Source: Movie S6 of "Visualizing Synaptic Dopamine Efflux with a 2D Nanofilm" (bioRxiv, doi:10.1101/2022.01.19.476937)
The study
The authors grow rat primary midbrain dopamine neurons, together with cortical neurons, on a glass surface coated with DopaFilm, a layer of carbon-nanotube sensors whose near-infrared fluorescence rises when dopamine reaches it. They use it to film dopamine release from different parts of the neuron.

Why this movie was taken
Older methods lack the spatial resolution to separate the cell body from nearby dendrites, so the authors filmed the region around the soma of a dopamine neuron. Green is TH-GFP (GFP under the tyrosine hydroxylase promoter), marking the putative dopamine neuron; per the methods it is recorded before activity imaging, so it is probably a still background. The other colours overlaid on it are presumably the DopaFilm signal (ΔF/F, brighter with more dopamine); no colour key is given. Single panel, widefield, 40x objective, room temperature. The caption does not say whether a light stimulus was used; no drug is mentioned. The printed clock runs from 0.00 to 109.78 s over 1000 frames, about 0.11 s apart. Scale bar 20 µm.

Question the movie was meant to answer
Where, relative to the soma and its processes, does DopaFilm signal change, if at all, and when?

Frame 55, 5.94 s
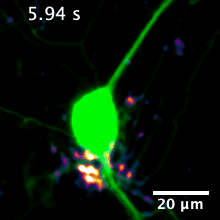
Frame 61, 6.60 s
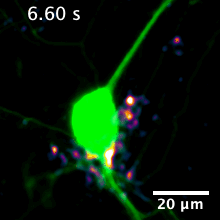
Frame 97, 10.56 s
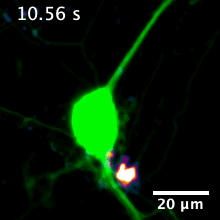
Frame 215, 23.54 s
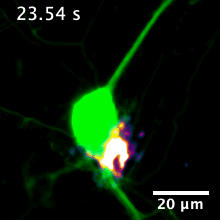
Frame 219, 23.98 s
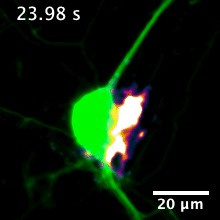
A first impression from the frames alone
One focus about 2-3 µm wide acts as a fixed hub: it fires alone, outlasts bouts and can precede bursts. Seen: a focus returns at the same place, within about 1 µm by eye, at 5.94, 6.16, 6.60, 9.24, 25.96, 26.62, 28.16, 107.14 and 107.36 s, and as one lobe at 109.78 s. It is lit before the flank group of 6.60 s, is the only strong signal left at 28.16 s, and precedes the flank burst of 109.56 s. At 40.48 s film only a few micrometres away saturates, yet the hub position lies at the dim margin of that burst. If the spot were merely very sensitive film, it should have been bright then. Inference: this is probably a discrete high-output source, such as a varicosity or fixed somatodendritic site, that often but not always takes part in larger flank bursts. The notes described its appearances separately and did not use the 40.48 s event to weigh source against sensor sensitivity.

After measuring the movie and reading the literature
A fixed dopamine spot beside the cell body
In one filmed dopamine neuron, a spot about 3 µm wide just outside the cell body lights up repeatedly in the same place and in two bouts stays lit while its neighbours are dark, but it leads only 2 of 24 bouts of its flank, and the paper already maps and stains this strip.

What could not be tested comes first. The movie gives clipped display colours at 0.22 s steps, with no uniform-dopamine gain map of this field and no dendrite marker at this spot. Cause, compartment and true amplitude therefore remain untested. Everything below concerns one cell in one 110 s movie.

Fine GFP-positive processes run along one side of the soma. At their upper end lies the focus. It is the second strongest peak of the time-averaged dopamine map, stays in place to within about a micrometre in all ten frames checked, and is roughly 3 by 2.3 µm in three of four solo frames.

The first reader's hub claim mostly fails. Of 24 flank bouts the focus is silent in 10; in the other 14 it is first in 2, later in 3 and tied in 9. Rise times show no lead. It stays on last in 6 of 14, goes off earlier in 4 and ties in 4. It has the longest mean event of 25 sites, but not the longest median. The soma-dendrite junction is the only bright region in more frames (25 against 19).

What survives is partial independence. The focus is bright with the rest of the flank dark in 24 of its 98 bright frames, more than the other flank sites, but 21 of those come from two bouts. In one, it holds a plateau for about 1.5 s and then drops. The 40 s argument needs correcting: the focus is dim at first, then climbs to 0.64 and 0.80. The better argument against film sensitivity alone is that each of two sites 3.9 µm apart can be bright with the other nearly dark (19 frames one way, 5 the other). Film patchiness is real and may still exaggerate brightness and duration.

The paper covers most of this. Fig. S12C,D maps this cell, plots the flank as ROI 1 with matching transients, and stains Bassoon. The top Bassoon cluster lies near the focus by my landmark reading, but neighbouring sites align less well, so the match is weak. The authors attribute such activity to commingling dendrites. Later DopaFilm work shows axonal varicosities releasing onto somata, so an axon remains possible.

The best reading is an ordinary discrete release site. Fixed solo sites appear in three of four other movies, one under TTX. Compared with the eLife version, only the separate behaviour of one sub-site inside ROI 1 is left as new, and it is thin.

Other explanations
1. Within the discrete-source reading, a varicosity of an axon (own or another TH+ neuron) rather than a dendrite: about 40%. For: thin process, long events; paper's temporal FWHM 1.75 s in axons, 0.9 s in dendrites, though those are evoked. Against: width 2-3.5 µm, nearer the dendritic 3.2 than the axonal 6.6 µm; authors call the strip dendrites. No MAP2 shown here.

2. Sensitive film alone: about 12%. For: micrometre patchiness under uniform 10 µM dopamine in Fig. S2A; the display floor makes a better patch look solitary. Against: double dissociation. Not calibrated here.

3. Local slow clearance or trapped dopamine: about 12%. For: longest mean duration; level lag. Against: flat plateau then drop; fast falls elsewhere.

4. Hub or trigger that drives the flank: about 3%. First in 2 of 14 shared bouts, later in 3, tied in 9; null rise asymmetry. Leads shorter than 0.22 s cannot be excluded.

5. Drift, repeated frames or compression: about 3%. No identical consecutive decoded frames; still background.

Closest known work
Nearest: PMC9363124, eLife version of the source (passages opened). Same: fixed hotspots on repeat, commingling dendrites at the soma, Bassoon near release sites, temporally uncorrelated spontaneous events. Left as new: only the separate behaviour of this one sub-site inside ROI 1, mainly in two bouts.
PMC13632744 (passages opened): DopaFilm and nIRCat hotspots about 2.4 µm at axonal varicosities apposed to dendrites and somata. Same sensor and size; axonal, on non-dopamine cells; supports the axon rival.
PMC6754207 (passages opened): RIM needed for evoked, not spontaneous, somatodendritic release; slice electrophysiology, no single sites imaged.
PMC13420364 (not opened, abstract): Munc13 in evoked but not spontaneous somatodendritic release.

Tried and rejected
Lead by onset order: 2 first, 3 later, 9 tied, 10 silent. Lead by correlation: none; level asymmetry points to lag. Consistent outlasting: 6 of 14. Unique solo site: no. Permanently slow film: not supported, median fall 0.77 against 0.66 s with many fast falls. Sensor gain alone: disfavoured by the double dissociation, not calibrated. Repeats and drift: none seen.

